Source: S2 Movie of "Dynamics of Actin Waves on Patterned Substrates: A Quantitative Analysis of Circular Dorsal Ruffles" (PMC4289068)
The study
The authors film circular dorsal ruffles (CDRs), actin-based wave structures that rise from the dorsal side of cells, on mouse fibroblasts. They compare cells of natural, irregular shape with cells forced into a disk shape on printed protein patches, and compare the dynamics with models of actin waves.

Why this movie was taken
It is one of four example movies of CDRs on naturally shaped cells that differ in the size of the region available between nucleus and cell edge. The cell is most likely NIH 3T3 X2, a modified line with more CDR-forming cells, in medium with serum and no added growth factor (inferred from the methods; the caption does not say). Phase contrast, single panel, no fluorescent marker; in phase contrast, intensity minima at CDRs correspond to actin maxima. The start of CDR formation was not captured. Imaged at 37°C. Printed clock 0.0 to 11.7 min, 234 frames, so about 3 s apart. Scale bar 25 µm.

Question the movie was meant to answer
How do the shape, size and position of a CDR change over time on a cell of this shape?

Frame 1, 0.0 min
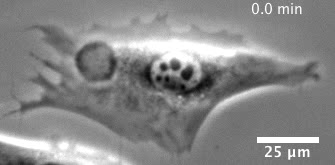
This fibroblast has already built a circular dorsal ruffle: a closed, dark ring about 16 µm across stands on its upper surface, between the nucleus and the branched end of the cell. In phase contrast the dark wall marks dense, actin-rich membrane, and the greyer interior is the cell surface it encloses. From other work, such walls are raised by branched actin, nucleated by Arp2/3 downstream of Rac and membrane phosphoinositides. Filaments assemble at the front and are dismantled behind, so the ring travels as a wave while its material turns over. Rings typically expand, stall and contract, sometimes ending in macropinocytosis.

The cell sets the boundaries for this wave. The nucleus, with its prominent dark nucleoli, sits in the thick cell body, while several thin, pointed processes splay from the branched end and a single tapered process extends from the other. The ring occupies the lamella between nucleus and edge, and its nearly round outline suggests that neither is strongly deforming it yet.

The movie asks how far the wave can travel, and how its shape changes, in this irregular space. Because formation was missed, one frame cannot tell whether the ring is expanding, stalled or already closing.

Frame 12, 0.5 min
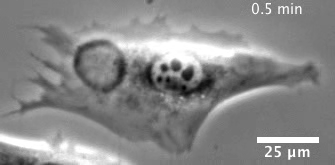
The ruffle is expanding, which settles the question left open at the start. In half a minute the ring has grown from about 16 to 21 µm across while staying closed, and the surface inside has become paler. This fits a wave that polymerises actin at its outer front and clears it behind, although phase contrast cannot show the filaments turning over.

The expansion is lopsided. The wall facing the nucleus and the wall facing the broad lamella have each advanced about 4 µm, roughly 8 µm/min. The walls facing the branched end and the nearby cell margin have moved only about 1 µm, so the ring's centre has drifted inward. Probably the wave has nearly run out of room near the margin, but continues where lamella lies ahead; locally uneven Rac or phosphoinositide signalling could also do this.

The nucleus-facing wall is the darkest, suggesting denser actin or a taller fold, though thicker cytoplasm beneath may contribute. The nucleus and cell outline barely move, so the wave is travelling across the cell rather than being carried by it.

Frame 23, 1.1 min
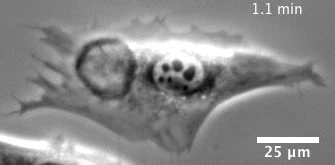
The ruffle is still expanding, now to about 24–25 µm across, and the growth remains one-sided. The nucleus-facing wall has gained nearly 4 µm (about 6–7 µm/min) and the wall entering the broad lamella about 3 µm. The side facing the branched end has stopped and even shifted slightly inward, though the cell's own small shift could account for that. The wall there remains dark and distinct, so the wave has stalled without collapsing, probably because its actin is still being renewed in place.

The ring is also losing its roundness. Its nucleus-facing wall has straightened and meets the lamella wall at a blunt corner, so the segments are advancing at different speeds. The thickening cell body probably slows the wall facing the nucleus, now about 7 µm away, but uneven signalling or membrane tension could do the same. A faint line inside the ring may be a small membrane fold. The wall looks weak beside the thick cell body, but the phase halo could be masking it there, so this is not evidence of a break.

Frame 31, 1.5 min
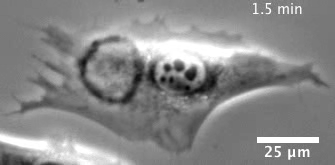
The ruffle is now both expanding and starting to retreat, depending on the side. The wall facing the branched end held for the first part of the interval, then moved inward about 1.5 µm. The nucleus shifted only about 0.6 µm, so this wall has probably turned from stalled to retreating. It has not faded: it is dark and slightly kinked, so its actin is probably still being renewed as the front reverses.

Opposite it, the nucleus-facing wall gained about 2.5 µm and now lies roughly 4–5 µm from the nucleus, looking clumpier where it nears the dark perinuclear cytoplasm. The lamella-facing wall advanced about 1.5 µm, more slowly than before. The ring, now about 25 by 27 µm, is therefore growing little in width while its centre moves toward the nucleus.

Retreat beginning on one side suggests local control, perhaps limited membrane or signalling near the margin, rather than a ring-wide switch. The faint internal fold has disappeared.

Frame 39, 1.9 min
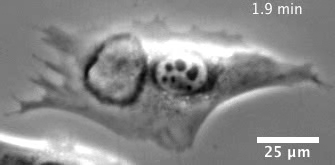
The ruffle has shifted from growing to mostly travelling: its trailing side now retreats about as fast as its leading side advances. The wall facing the branched end moved inward about 2 µm, and more along its upper stretch, while the nucleus moved only about 0.6 µm. This confirms the reversal suspected earlier. The retreating wall has flattened and become thinner and sharply dark, so it is being drawn in as a dense fold rather than dissolving. Branched actin is probably still being built there, perhaps with the front's polarity now reversed. Membrane tension could also pull it inward; myosin contraction is less likely, because in other mouse fibroblasts these waves form and travel at similar speed with myosin II inhibited (PMC3080874).

The nucleus-facing wall advanced about 2 µm and now nearly touches the dark perinuclear cytoplasm. The wall facing the broad lamella has almost stalled despite open surface ahead, so lack of space cannot be the only brake; limited actin regulators or membrane may contribute. Uneven wall speeds are making the ring more angular.

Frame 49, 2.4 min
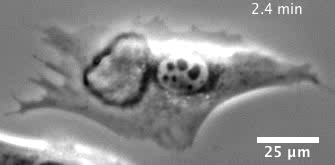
The ruffle has nearly stopped travelling and is now being reshaped, because its retreat has narrowed to one stretch of wall. The stretch between the branched end and the nearby cell margin folded inward about 2–3 µm, while the wall just beside it, at the ring's tip, first crept outward about 1 µm and then mostly returned. A notch has formed where the retreating stretch meets the paler wall near the margin, and the ring now tapers toward the branched end. The earlier retreat of this whole side has therefore not continued evenly.

The retreating stretch has become dark and beaded, and finally looks doubled around a small pale centre. Probably its membrane is crumpling or looping as it shortens; nothing shows that a macropinosome has formed.

The nucleus-facing wall gained only about 1 µm, hardly more than the nucleus itself shifted, and now merges with the dark perinuclear cytoplasm. The lamella-facing wall has stalled. Expansion has probably ended on all sides, but contraction is still local.

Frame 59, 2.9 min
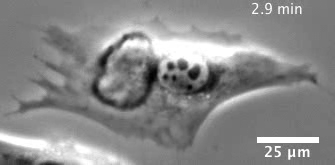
The ruffle has resumed travelling toward the nucleus, as its whole branched-end side now draws inward. The tip, which had hesitated, retreats steadily by about 3 µm (roughly 7 µm/min), while the beaded stretch beside it moves less. The opposite wall, below its contact with the perinuclear cytoplasm, advances 1.5–2 µm, more than the nucleus shifts, and the lamella-facing wall gains about 1 µm. I therefore called the end of expansion too early: those walls had slowed, not finished.

The ring narrows along the cell's long axis from about 26 to 24 µm but does not shorten across it, so it is translocating and becoming oval rather than closing uniformly. Between the tip and the beaded stretch the wall first thins, then indents, probably where neighbouring segments with different actin activity pull in unevenly. The doubled stretch loses its pale centre and becomes a broad, blurred band. Its fold has probably closed or flattened; nothing shows an internalised vesicle.

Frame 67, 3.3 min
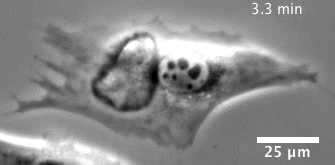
The ruffle is now folding inward along one stretch of wall rather than retreating as a whole side. The beaded stretch moves about 3 µm toward the ring's interior (roughly 7 µm/min), first straightening the old indentation, then forming a sharper notch. The tip toward the branched end is pulled in about 1 µm, then creeps back to where it began, so its steady retreat in my last note did not last. Neighbouring segments are again out of step, probably because actin assembly or tension differs locally.

Short spikes trail outside the retreating stretch, possibly small folds left as its thick, crumpled membrane is drawn in.

The front is still advancing: the thin wall beside the cell body gains about 2 µm and the lamella-facing wall nearly 1 µm, while the nucleus shifts only about 0.3 µm. That thin wall can be followed to the perinuclear cytoplasm, supporting a continuous ring. The ring is deforming while the area it encloses stays at about 510 µm², so there is no sign yet of closing.

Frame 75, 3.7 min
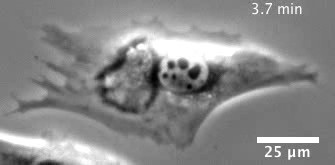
The ruffle starts to shrink and loses its continuity: its wall is breaking into segments instead of drawing shut as one ring. The area it encloses, about 510 µm² until now, falls by roughly 14%, and is already falling before the wall breaks. The thin arc joining the cell-margin side to the perinuclear region persists through most of the interval, then drops out within about 6 s, although the cell body's phase halo could hide a faint remnant. Gaps also open at the tip facing the branched end and at the corner between the lamella-facing and nucleus-facing walls. Actin loss is probably outpacing assembly at these sharply bent junctions, though the folds could simply have flattened there.

The remaining segments stay dark, so the ruffle is not dissolving everywhere. The formerly beaded stretch straightens into a thick band, while the wall beyond the tip gap retreats about 2–3 µm, leaving the two ends offset. The lamella-facing and nucleus-facing walls have nearly stalled. Inside, the pale surface near the margin shrinks to a few bright spots amid granular texture, perhaps from membrane folding; none can be identified as a macropinosome.

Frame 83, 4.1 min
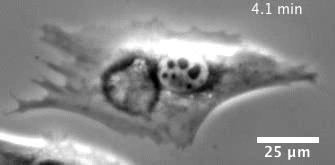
The ruffle has rejoined and goes on contracting, so the breakup in my last note was temporary while the shrinkage was not; the enclosed area falls by about another fifth. At the tip facing the branched end, the outer segment draws inward about 2.5 µm until its offset end meets its neighbour. Within roughly 10 s the two form one smooth wall, leaving a small dark fold inside that becomes less distinct. Probably actin assembly recovered across the gap, though membrane tension straightening the two ends could also have aligned them.

The cell-margin side changes most. Its thin outer remnant fades first, then a dark, fuzzy wall appears several micrometres further in, reaching toward the perinuclear cytoplasm. Part of this shift is therefore probably replacement of the old crest rather than steady travel. The bright spots are gathered into a small cluster beneath it, perhaps crowded membrane folds; no macropinosome can be identified.

The nucleus-facing and lamella-facing walls move only about 1 µm, and their corner gap narrows. The ring shrinks mainly across the cell, to about 23 by 24 µm, and becomes rounder.

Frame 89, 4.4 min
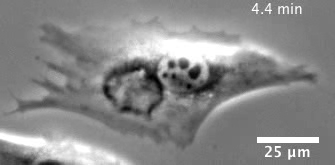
The ruffle is contracting across the cell but not along it, so it is flattening rather than closing evenly. The cell-margin wall, which appeared further in during the last interval, now travels inward continuously by about 2.5 µm (roughly 8 µm/min), consistent with an active retreating front. Opposite it, the lower stretch of the nucleus-facing wall bulges outward about 1 µm while the nucleus barely shifts. The ring goes from about 23 by 24 µm to 24 along the cell by 21 across.

The tip facing the branched end has paused. The lamella-facing wall straightens and pulls in about 1 µm along its middle, while its corner with the nucleus-facing wall stays out as a cusp. A dark knot and a thin, pale stretch develop along this once-smooth wall, probably where actin assembly or folding has again become uneven.

The advancing margin wall carries the bright cluster inward, where it condenses into one spot and then shrinks. Membrane folds are probably being crowded or flattened there; uptake into a macropinosome is possible but not shown.

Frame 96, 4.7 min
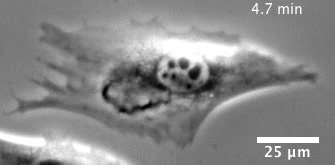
The ruffle is contracting across the cell while pushing out a new front past the nucleus, so it is being redirected rather than simply closing. Its nucleus-side end advances about 3 µm (roughly 9 µm/min) along the nucleus's lamella-side flank, while the nucleus barely moves. The ring goes from about 24 by 21 to 27 by 17 µm. This new tip is thin and pale, perhaps a low fold with little actin. The wave has probably found passage where the surface is lower beside the nucleus, although a local burst of actin assembly could also start it.

The cusp pulls in about 3 µm and its outer spike fades; the lamella-facing wall then becomes straighter, thicker and darker, perhaps as slack membrane is gathered into one fold. The margin wall first moves inward about 2 µm, then blurs into a broad band as its crest flattens or loses actin. The branched-end crescent holds its place. The bright spot fades without an identifiable macropinosome.

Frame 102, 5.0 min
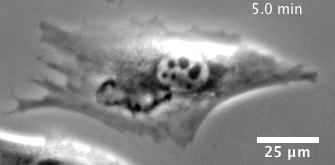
The ruffle is reorganising rather than contracting as a ring: it now stretches along the cell at both ends while its middle folds together. The branched-end crescent holds until the last 6–9 s, then pushes outward about 2 µm. Its lower part fades as it moves and its upper end hooks inward. Retreat is therefore locally reversible, perhaps because actin assembly has restarted on its outer side.

The nucleus-side front gains almost nothing but turns from thin and pale to dark. Probably actin or folded membrane accumulates where that advance has stalled, perhaps against the cell body. Along the lamella-facing wall, two dark knots converge from about 9 to 3 µm apart, and the stretch beside them bends inward, as if slack membrane is bunching up.

Above this wall, a bright, round area about 4 µm across becomes distinct. It could be a closing cup or early macropinosome, but a pale hollow between folds would look similar. The broad margin-side band fades into the granular cytoplasm, leaving that side apparently open.

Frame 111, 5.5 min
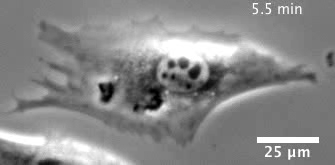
The ruffle has split and is now closing as two separate contractions. The wall joining its ends first smooths into a continuous fold, then disappears within about 6 s, probably as its actin disassembles or its crest flattens. The branched-end piece creeps outward another 1 µm or so before reversing. Its faint outer wall darkens, the piece bends through a square into a nearly closed triangle, and its roughly 5 µm-wide interior is obliterated in about 9 s. The surviving walls probably gather into a taller, actin-rich clump, as the stronger phase halo also suggests.

The nucleus-side piece pulls back about 3–4 µm from its furthest advance and crumples into thick folds, leaving one small knot separate. Its pale, round area widens and dims before being squeezed between these walls, which favours a hollow over the early macropinosome I considered. Either closure could trap fluid, but no vesicle can be identified. The cell outline barely changes, so the collapse is confined to the dorsal surface.

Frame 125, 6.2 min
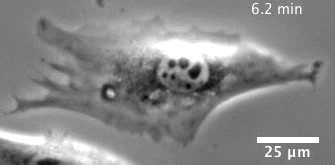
The ruffle is finishing its collapse, and the two remnants end differently. The branched-end clump rounds into a compact ring about 7 µm across. A pale spot appears at its centre by 5.7 min and grows to about 4 µm, while the outer diameter hardly changes, so the dark rim thins from within. This is the best candidate yet for a macropinosome: the walls have probably closed over trapped medium, and their actin coat is now coming apart around a fluid-filled vesicle. An open pit between flattening folds could look the same, and sealing cannot be seen here.

The nucleus-side folds first squeeze into one solid mass, obliterating their hollow by 5.7 min. The mass then shrinks to a small knot beside an irregular pale patch, and the separate knot fades. Actin disassembly and flattening membrane probably dominate here, though the patch could be a second, less regular vesicle. The weakening phase halos also suggest that both remnants are becoming lower.

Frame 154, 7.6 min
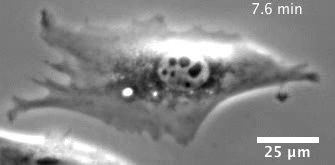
The ruffle has ended, and its branched-end remnant has most likely become a macropinosome that the cell is carrying inward. The pale centre brightens sharply and widens, as medium less refractile than cytoplasm would, and its dark rim fades into the surroundings, probably as the actin coat comes apart. The body, about 4–5 µm long, travels about 6.5 µm toward the nucleus, which hardly moves. An open pit between flattening folds would be unlikely to travel this far intact.

Transport has two phases. The body first creeps along at 3–4 µm/min, elongated and tilted, then covers over 2 µm in the last 15 s or so and rounds up. It has probably slipped free of residual actin or crowded cytoplasm; dynein pulling along microtubules is a likely motor, but cannot be seen here.

The nucleus-side patch condenses into a bright spot under 2 µm across and stays beside the nucleus. This makes a second, smaller vesicle likelier than the simple flattening I favoured earlier. No new dorsal wall appears.

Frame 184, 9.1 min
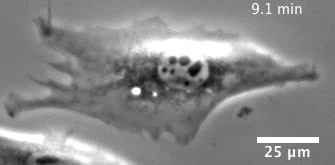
The probable macropinosome completes its inward trip and parks, so its transport is discontinuous and has now paused. It covers about 1.5 µm in the first 15 s, continuing the earlier burst, then slows to roughly 2.5 µm/min and barely moves after about 8.6 min. It stops some 7–8 µm short of the smaller bright vesicle, which keeps its place beside the stationary nucleus. Its motor may have detached, or crowded perinuclear organelles may be blocking it.

Both vesicles get smaller. The larger becomes nearly round and contracts from about 3.8 to 3.5 µm across by 8.3 min, then holds its size. Rounding of a flattened body could account for this without fluid loss. The smaller narrows gradually from about 1.9 to 1.65 µm, which does suggest early maturation; in macrophages, macropinosomes shrink as ions and water leave (PMC9203271). They do not fuse.

No new dorsal wall forms, so the surface may be refractory or simply unstimulated. Protrusion continues at the edge: the uppermost process of the branched end extends a thin, swinging spike beyond 10 µm, probably a filopodium or retraction fibre.

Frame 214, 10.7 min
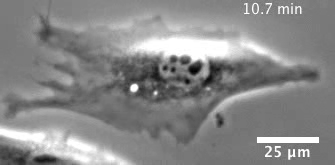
The probable macropinosome has paused in the perinuclear cytoplasm, and the cell is not starting another ruffle. Its last move is slightly backward. By about 9.4 min it slips roughly 0.7 µm away from the smaller vesicle, then mostly keeps pace with a shared drift of about 1 µm or less that also carries the nucleus. The two vesicles end about 9 µm apart, not 8, so they are not converging to fuse. A brief kinesin pull, or recoil of the surrounding cytoplasm, could explain the slip.

The larger vesicle settles from slightly oval to nearly round, about 3.3 µm across. Its cross-section falls by only about a tenth, so any loss of fluid is modest. The smaller vesicle keeps shrinking, by nearly a fifth in cross-section, and looks a little dimmer by the end. Maturation probably contributes; a focus change is less likely alone, since its neighbour stays bright.

The granular perinuclear cytoplasm becomes darker and more sharply bounded on the lamella side of the nucleus, probably as organelles spread around the vesicles. The dorsal surface of the lamella remains smooth.

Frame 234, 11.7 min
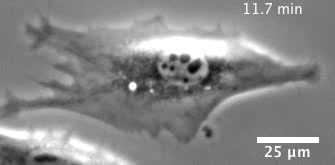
The smaller vesicle is now being transported, and it moves toward the larger one. It stays put until about 11.2 min, slides roughly 1.5 µm away from the nucleus in about 20 s, then stops. The larger vesicle drifts by about 1 µm and the nucleus by less. The gap closes from about 9 to 8 µm, so my view that they are not converging no longer holds for this minute, though nothing shows docking or fusion. A short stop-and-go run suits a motor, but local cytoplasmic flow could do it too. The smaller vesicle also keeps dimming and shrinking, probably as it loses fluid or concentrates its contents; the larger stays round and bright.

At the branched end, the uppermost process pushes out a blunt lobe of about 5 µm, probably by new actin assembly. Protrusive activity therefore continues at the edge, while no new ruffle forms on the dorsal surface before the movie ends.

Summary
This fibroblast's circular dorsal ruffle behaves as a wave: in other work, branched actin assembles at the front and is dismantled behind, so the wall travels while the cell stays put. The ring grew from about 16 µm (0.0 min) to 25 by 27 µm (1.5 min), fastest toward the nucleus and broad lamella, and reached its full area by about 2.4 min. The wall facing the branched end stalled by 1.1 min and then retreated, so the ring shifted toward the nucleus. As it reached the perinuclear cytoplasm (1.9–2.4 min) it became angular. It began to shrink at about 3.5 min; its wall briefly broke (3.7 min) and rejoined (4.1 min). It flattened while a short front slid past the nucleus (27 by 17 µm, 4.7 min), then split and collapsed in two places (5.0–5.5 min). Each left a bright body (6.2–7.6 min), probably a macropinosome enclosing medium. The larger moved about 6.5 µm inward by 7.6 min and about 10 µm in all before parking by 8.6 min. No new ruffle formed by 11.7 min.

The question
The movie answers this partly. Size: enclosed area triples from about 150 to 440 µm² (0.0–1.5 min), creeps up to about 500 (2.4 min), holds near 510 while the ring travels and deforms (to 3.4 min), then falls to about 300 (4.4 min) before the ring splits and collapses (to 6.2 min). Position: between 0.0 and 4.1 min its centre moves roughly 17 µm toward the nucleus and broad lamella, while the nucleus shifts only about 3 µm. Shape: round at 0.0, angular by 2.4, rounder at 4.1, elongated at 4.7, two remnants by 6.2 min. The cell margin and nucleus appear to brake the nearby walls, as in other work where rings usually reverse on approaching either (PMC5481797). But the lamella-facing wall slowed to a creep with open surface ahead, so space alone cannot explain the pattern. Formation was missed, phase halo hides some wall, and one cell cannot establish a rule.

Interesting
1. Wall segments reverse independently: one side retreats while another advances (1.5–1.9 min), and the branched-end crescent later pushes out again (5.0 min). Front direction may be set by local actin regulators; myosin pulling is less likely, since these waves travel with myosin II inhibited (PMC3080874). The motion is clear, the cause uncertain; image Arp2/3 and PIP3 reporters together, and perturb Rac locally with light.

2. One ruffle closes at two sites, yielding two probable macropinosomes of different size and fate: the larger contracts early, from about 3.8 to 3.5 µm across (7.6–8.3 min), then changes little and stays bright, while the smaller goes on shrinking and dimming to the end. Splitting may determine vesicle number and size. I am fairly confident of the larger vesicle, less of the smaller; add fluorescent dextran, wash it out, and follow Rab5 and Rab7.

3. The larger vesicle travels in bursts and halts in the perinuclear cytoplasm; the smaller later makes a short run toward it (11.2–11.7 min). Motors or release from residual actin could explain this. Stop-and-go motion is clear, its mechanism a guess; label microtubules and inhibit dynein or depolymerise microtubules after closure.

